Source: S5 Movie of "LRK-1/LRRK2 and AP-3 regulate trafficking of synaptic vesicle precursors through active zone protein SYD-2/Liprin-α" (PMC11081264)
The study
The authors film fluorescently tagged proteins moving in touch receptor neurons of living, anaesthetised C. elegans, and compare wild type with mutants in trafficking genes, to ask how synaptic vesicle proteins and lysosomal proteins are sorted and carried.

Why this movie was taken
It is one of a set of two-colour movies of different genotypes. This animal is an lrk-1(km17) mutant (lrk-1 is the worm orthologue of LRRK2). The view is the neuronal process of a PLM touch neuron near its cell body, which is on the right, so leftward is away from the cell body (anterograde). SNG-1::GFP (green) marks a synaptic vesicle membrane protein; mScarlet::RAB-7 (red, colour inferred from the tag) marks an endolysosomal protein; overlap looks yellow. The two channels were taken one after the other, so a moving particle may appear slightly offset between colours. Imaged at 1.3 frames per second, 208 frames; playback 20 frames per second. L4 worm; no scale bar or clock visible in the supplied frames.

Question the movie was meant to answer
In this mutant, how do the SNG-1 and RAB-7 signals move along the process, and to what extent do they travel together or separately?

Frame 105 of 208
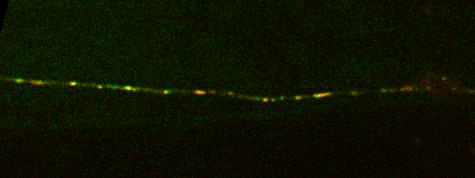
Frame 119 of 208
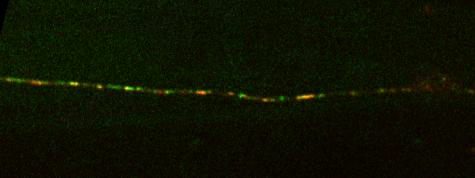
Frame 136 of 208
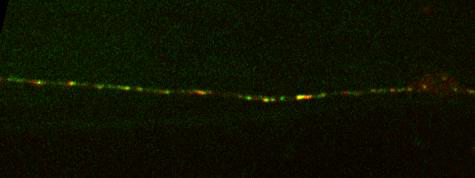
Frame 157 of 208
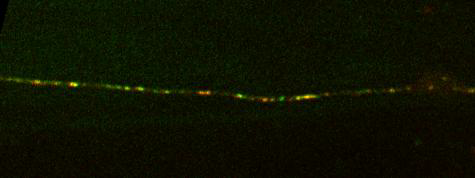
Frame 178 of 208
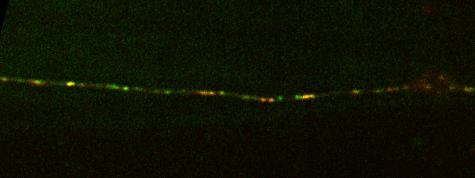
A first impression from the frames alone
One axonal compartment sends SNG-1-rich cargo outward and SNG-1-free RAB-7 cargo toward the cell body almost at the same time. Seen: a carrier with SNG-1 and dim RAB-7 leaves outward. Nearly at once a RAB-7 particle with no detectable SNG-1 leaves the opposite side and creeps toward the kink for about 7 s, while the parent stays and is RAB-7-rich. Known: LRK-1 and AP-3 are thought to sort these proteins at or near the Golgi. Inference: if both pieces came from one mixed organelle, the axon may do some late sorting without LRK-1, with products leaving in opposite directions. Two adjoining organelles that simply part would look the same.

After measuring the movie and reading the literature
Opposite departures probably two carriers passing a third
Two carriers do leave opposite sides of a parked compartment in a worm nerve process at almost the same moment, but seconds earlier two similar carriers had arrived from the matching sides, so they were probably passing it rather than being sorted out of it.

In this lrk-1 axon a bright, RAB-7-rich compartment is parked on the far side of the kink. The first reader saw a carrier with SNG-1 leave it outward and a RAB-7 particle leave toward the cell body almost together, and asked whether one mixed organelle had been sorted into two products. This is one event in one animal.

The departures are real. In kymographs the outward carrier leaves at frames 142-147 and the red particle at frames 143-152. The red particle has RAB-7 24.5 and SNG-1 3.0 (sd 4.8); the outward carrier has 16.7 and 21.2, so its RAB-7 is not especially dim.

The preceding seconds change the meaning. A mixed carrier came from the cell-body side at frames 120-131, with SNG-1 share 0.55, and a RAB-7-rich carrier came from the distal side at frames 128-139, with share 0.30. Both departing pieces, 2 of 2, therefore follow an arrival moving the same way. The mixed pair keeps its share, 0.55 and 0.56. I prefer two carriers passing a parked one, at about 0.65.

That is not proved. The carriers cannot be followed while they overlap the compartment. When I asked whether arrivals here are followed by far-side departures more than chance allows, 9 of 11 were, but time-shifted data gave 6.25, P 0.10. An earlier and poorer detector found paired exits more often than expected, P 0.02, one of two pairs being doubtful. The red carrier's SNG-1 share falls from 0.30 to 0.11, within error, and a second run toward the cell body fell from 0.39 to 0.26. Brief docking with exchange of cargo therefore stays open at about 0.20.

Late sorting by direction fares worse. Red departures from this compartment went toward the cell body at frames 51 and 143 and outward at frame 74, so colour does not predict direction here. The compartment's own brightness cannot settle the matter, and it is itself composite, later parting into two tracks.

Crossing was also seen once in the lrk-1 CTNS-1 movie, with share 0.11 before and 0.10 after, and once in the apb-3 movie. These were picked by eye. The matching wild type movie was too crowded to score.

The paper counts RAB-7-only movers, a few per cent in lrk-1, and proposes separation of these proteins at SV-lysosomes; I found no such event described. The nearest paper I opened, a review, says parked cargo in axons obstructs moving cargo, which can get past. What remains new is only an unproven hint of exchange. Photoconverting the parked compartment before the departures would decide it.

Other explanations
1. Arriving carriers dock or fuse with the compartment, exchange cargo and leave: about 0.20. For: share falls 0.30 to 0.11 and 0.39 to 0.26 in two runs toward the cell body; the share was unchanged or rose in the frame 109-118 crossing. Against: the first drop is within error and its entry path crosses a faint static SNG-1 spot. Cause untested.
2. Late sorting of one mixed organelle into products that leave in opposite ways: about 0.07. For: near-simultaneous exits of different colour. Against: both colours and directions were present in the arrivals; red departures went both ways (frame 51 and 143 toward the cell body, frame 74 outward), so composition does not predict direction here. Mass balance cannot decide: the compartment kept 0.83 of RAB-7 and 0.78 of SNG-1, but other places ranged 0.65-1.24 in RAB-7.
3. Adjoining organelles part: about 0.08. For: the compartment has two lobes by frames 154-168 and two tracks after about frame 185. Against: arrivals already account for both pieces.
4. Timing by chance alone: compatible with any of these. A first detector gave 2 paired exits against 0.38 expected, P 0.02, which favours coupled exits, but one pair (frames 73/76) is doubtful and that detector missed known events.

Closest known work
PMC6823667 (review, opened in passages) is nearest to my explanation: parked cargo in axons obstructs moving cargo of any type, and cargo can bypass crowding. What is left over is only this particular SNG-1/RAB-7 example. 
PMC11081264 (source, opened): reports co-transported and RAB-7-only movers and proposes separation at SV-lysosomes; does not describe this event. 
PMC7478246 (opened in passages): in rodent axons SV proteins and lysosomes mostly travel separately, about 5-25% together; static foci were left out of its analysis. 
PMC5716593 (opened in passages): UNC-16, LRK-1 and AP complexes set carrier composition at Golgi or post-Golgi compartments; no late axonal splitting in the passages read. 
PMC7873188 and PMC8025234: search openings only.

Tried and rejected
Mass balance (other places vary too much). First exit detector (P 0.02 for paired exits, too few events and poor recall). Second, broader detector, which recovers the red arrival and both departures: arrivals followed by far-side departures 9 of 11, P 0.10, so timing alone does not prove passing. Drift and repeated frames excluded in this window. S1, S6 and S7 movies not opened: they carry CTNS-1, not RAB-7.

